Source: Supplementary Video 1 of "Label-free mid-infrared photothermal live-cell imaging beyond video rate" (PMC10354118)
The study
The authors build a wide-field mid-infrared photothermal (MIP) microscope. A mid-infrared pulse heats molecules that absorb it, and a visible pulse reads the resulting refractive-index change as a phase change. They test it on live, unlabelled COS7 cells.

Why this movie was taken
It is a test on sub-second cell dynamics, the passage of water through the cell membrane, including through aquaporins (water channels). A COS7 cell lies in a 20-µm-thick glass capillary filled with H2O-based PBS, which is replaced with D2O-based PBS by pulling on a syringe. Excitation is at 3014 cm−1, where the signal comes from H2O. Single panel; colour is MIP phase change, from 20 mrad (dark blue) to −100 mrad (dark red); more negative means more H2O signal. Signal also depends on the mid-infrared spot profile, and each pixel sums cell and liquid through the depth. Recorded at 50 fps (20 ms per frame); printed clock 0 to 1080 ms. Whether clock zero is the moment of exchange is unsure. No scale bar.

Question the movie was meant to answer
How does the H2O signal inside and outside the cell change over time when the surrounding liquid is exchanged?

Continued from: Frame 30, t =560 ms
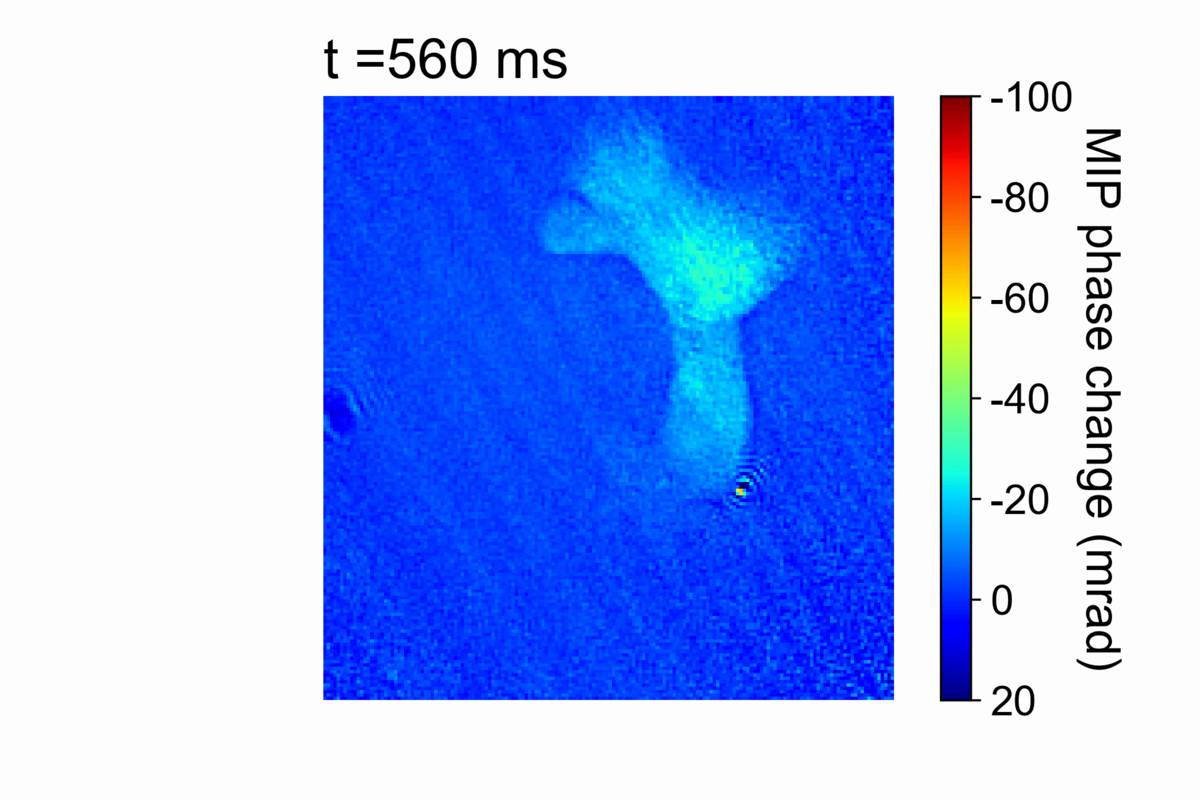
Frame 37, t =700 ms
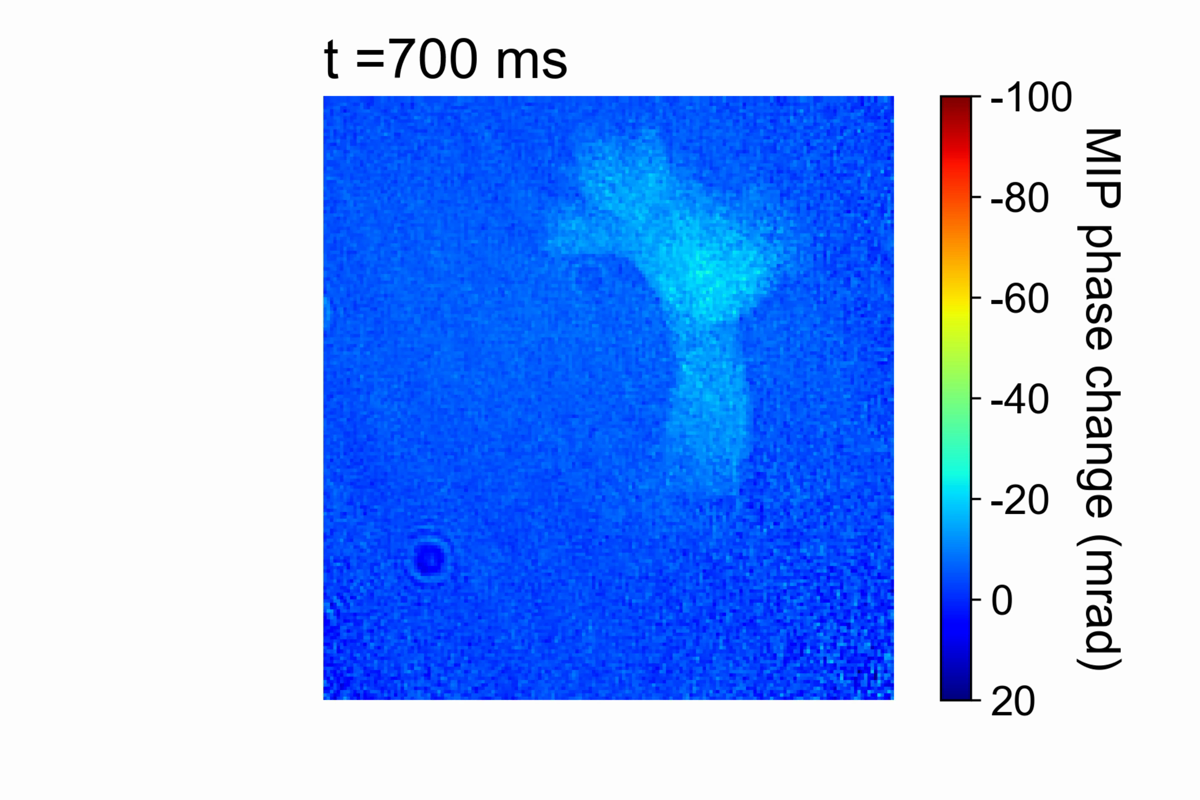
The cell keeps swapping H2O for D2O through its membrane, and the loss is slowing as the remaining gradient shrinks. The core fades gradually to about −13 to −21 mrad, and the lower limb to about −11 to −15. The bath stays within a few mrad of its earlier level and is, if anything, slightly more negative on the left, so continued thinning of H2O outside does not explain the fall. The cell's excess again drops by about 40-45% in 140 ms, consistent with a time constant near 300 ms.

If the cell is a few micrometres thick, that rate implies a permeability of around 10 µm/s, plausible for a mammalian membrane but unable to reveal the aquaporin share. In single HeLa S3 cells the same isotope exchange took about 100 ms, and 43 ms with AQP4 (PMC6298983), so this cell is slower, though shape and washout differ. The cell outline remains, without obvious shrinkage. Its residual signal could include protein and lipid as well as H2O; only a plateau would help distinguish them.

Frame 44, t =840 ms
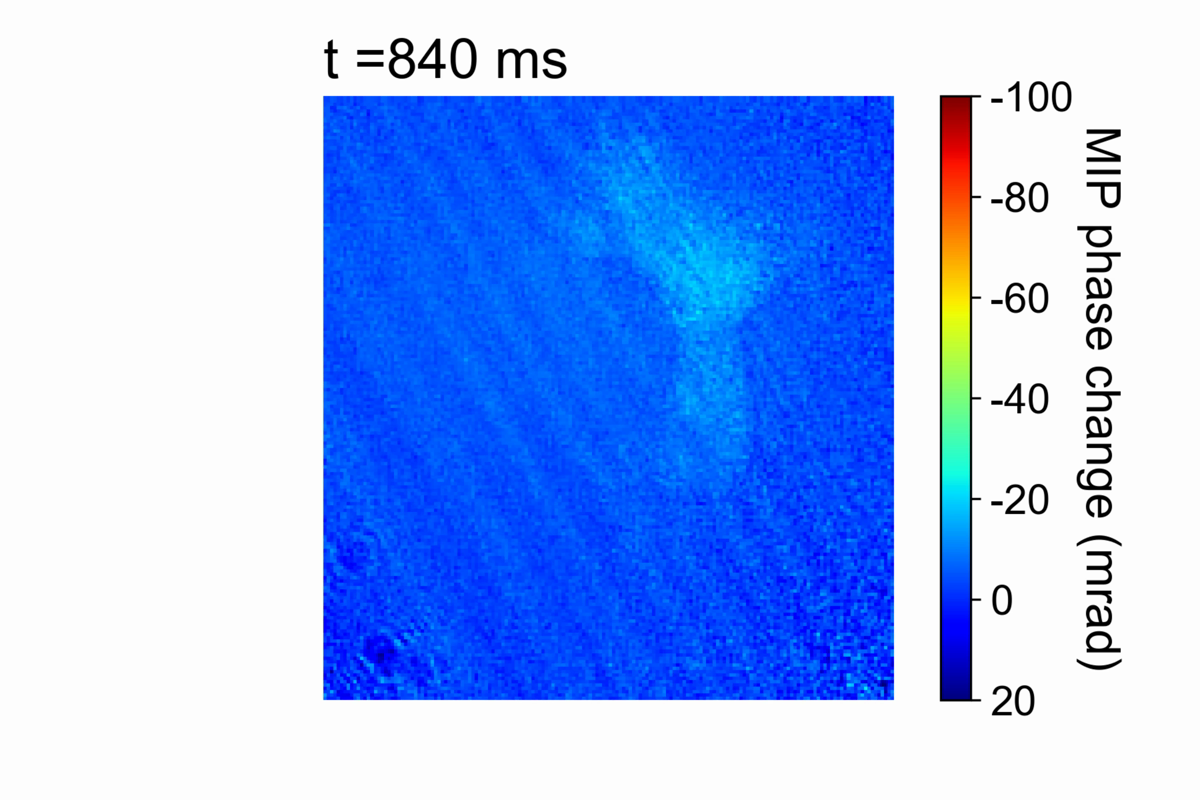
The cell is probably still exchanging its last H2O for D2O through the plasma membrane, but little gradient is left and the loss is now slow. The core eases to roughly −9 to −17 mrad and the lower limb by 2-3 mrad, while the nearby bath stays near −5. The remaining excess falls by about a third, to some 8 mrad in the core, still compatible with a time constant near 300 ms, but a slower tail or a protein and lipid floor would fit equally well.

Such isotope exchange reports diffusional permeability, and any poorly stirred liquid beside the cell would also slow it. The figure of around 10 µm/s is therefore more likely an underestimate of what the membrane itself allows.

Oblique bands flare over cell and bath alike around 820 ms and then weaken, supporting interference rather than water movement. They blur the pointed left end, which was distinct just before, so this is not retraction or shrinkage.

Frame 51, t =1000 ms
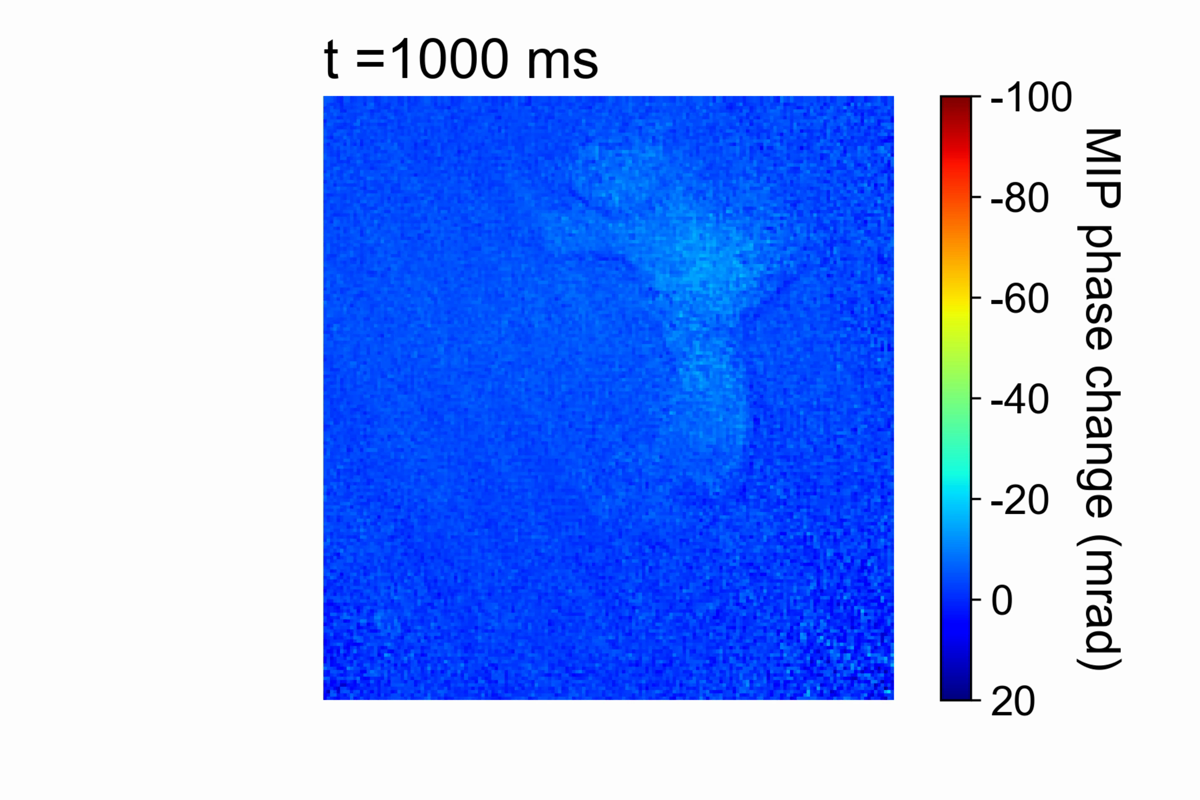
The cell is in the tail of its H2O-D2O exchange, and what signal remains is fading only slowly. The core eases from about −14 to roughly −11 mrad, while the bath stays near −5. The fall is not smooth and only slightly exceeds the flicker: core and bath both strengthen briefly at 920-940 ms, so that is not water returning to the cell. The core's excess over the bath has gone from about 8 to 6 mrad, a loss of roughly a quarter in 160 ms. A 300 ms time constant would have removed about 40%, so a slower tail fits somewhat better, though the difference is close to the noise.

No plateau is evident, so leftover H2O cannot be separated from slower-exchanging compartments, or from C–H and N–H bonds of lipids and proteins, which may absorb weakly near this wavenumber.

Thin positive-going lines now border the upper lobe, pointed left end and notched flank. They appear suddenly in this frame, so slight movement between pulse-on and pulse-off images is likelier than a membrane change. The cell's main outline holds, without obvious shrinkage or swelling.

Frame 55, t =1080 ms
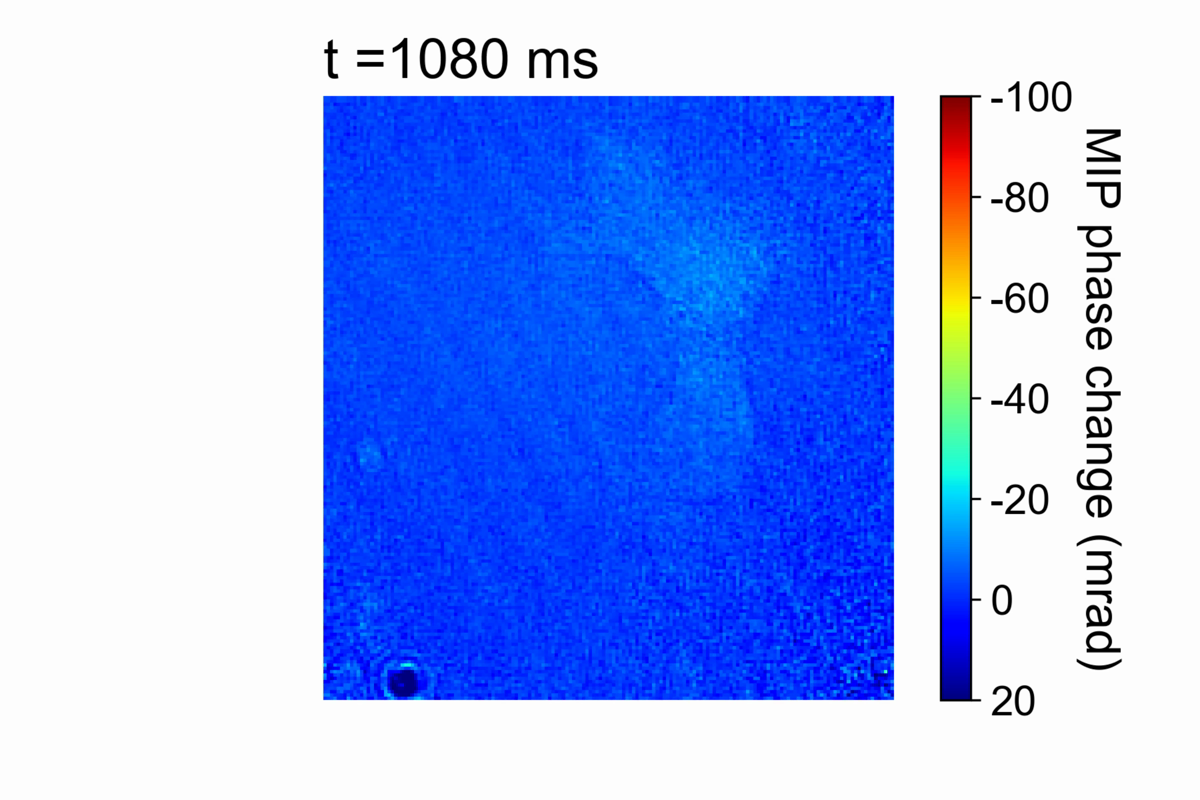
The cell has reached the end of its visible H2O-D2O exchange, with no clear further loss measurable over these 80 ms. The core reads about −6 to −11 mrad and the bath near −4, leaving an excess of about 5. With a 300 ms time constant the remaining excess would fall by only 1-2 mrad, less than the flicker that briefly strengthened both cell and bath at 1040 ms. A residual of slow-exchanging H2O, lipid or protein therefore cannot be told apart from an unfinished decay.

The positive-going lines along the flank weaken, return at 1040 ms and then mostly disappear, so they are not a lasting membrane change. Small bodies appear in the liquid, including one far into positive values; it is probably a drifting particle, since heated H2O gives the opposite sign. The upper lobe and left end blur into the bath as contrast runs out, without clear shrinkage.

Overall, the bath lost most of its H2O by about 300-360 ms and the cell followed over several hundred more, which supports membrane-limited exchange; the aquaporin share would need a blocked-channel comparison.

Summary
A COS7 cell's plasma membrane lets water cross through lipid and any aquaporins. When D2O saline replaces H2O saline, H2O leaves the cell and D2O enters, so water can exchange with little net volume change. Up to 120 ms, cell and bath were both H2O-rich and varied together by less than 10%; liquid on the cell's concave left side read almost as strongly as the cell. At 140-160 ms nearly the whole field shifted, even liquid that had given almost no signal, so this was an added phase shift, probably from D2O changing the liquid's refractive index, and not more heating or water entry. From 180 ms cell edges gained contrast as the bath lost H2O, though the shift distorted absolute values until about 240 ms. The bath fell to about −20 mrad at 300 ms and −7 at 420. The core's excess over the bath peaked near 37 mrad at 300 ms, then fell to 30 at 420, 20 at 560, 12 at 700 and 5 at 1080 ms. The attached cell kept its width, without clear shrinkage or swelling.

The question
H2O signal falls first outside the cell, mainly between 180 and 360 ms, and later inside it, decaying over several hundred milliseconds with a time constant of roughly 300 ms (about 340 in the core, 280-290 in the lower limb). The 420 ms frame shows this best, with an H2O-rich cell in a nearly H2O-free bath; 560-1080 ms show the cell following. The movie answers the order and approximate timing clearly, but the mechanism only partly. The membrane probably limits exchange, since diffusion through the depth of a thin cell should be much faster, though unstirred liquid could add delay. The phase shift, clipping and depth-summing obscure the early phase, so the onset of efflux is unsure. Aquaporin and lipid shares cannot be separated. HeLa S3 cells exchanged in about 100 ms, or 43 ms with AQP4 (PMC6298983), but size and shape differ.

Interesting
First, a sharp boundary crosses the neck. From 300 ms the signal drops there by about 15 mrad from core to lower limb, and the time constant changes from about 345 ms above to 285 ms below. The upper lobe, with a weaker signal than the limb, is nevertheless slower, so thickness alone does not explain it. Two cells in contact is a reasonable guess. I am fairly sure of the boundary, not of its cause. A membrane or nuclear stain would tell.

Second, thin parts exchange only slightly sooner. The apron's excess is about six times weaker than the core's, yet its time constant is about 230 ms against 340. Exchange limited by membrane alone, column by column, should scale with thickness. Water mixing sideways within the cell, or slow liquid near the glass, could even it out. Confidence is moderate, because thickness is unknown. Decay rates against a cell-thickness map would test it.

Third, the core still exceeds the bath by about 5 mrad at 1080 ms. This could be unfinished exchange, slow-exchanging H2O, or lipid and protein absorption; depending on the span fitted, the decay ends at a floor of anything from 0 to about 3 mrad. The excess is fairly certain, its cause is not. Longer recording and an infrared spectrum after full D2O equilibration would distinguish these.

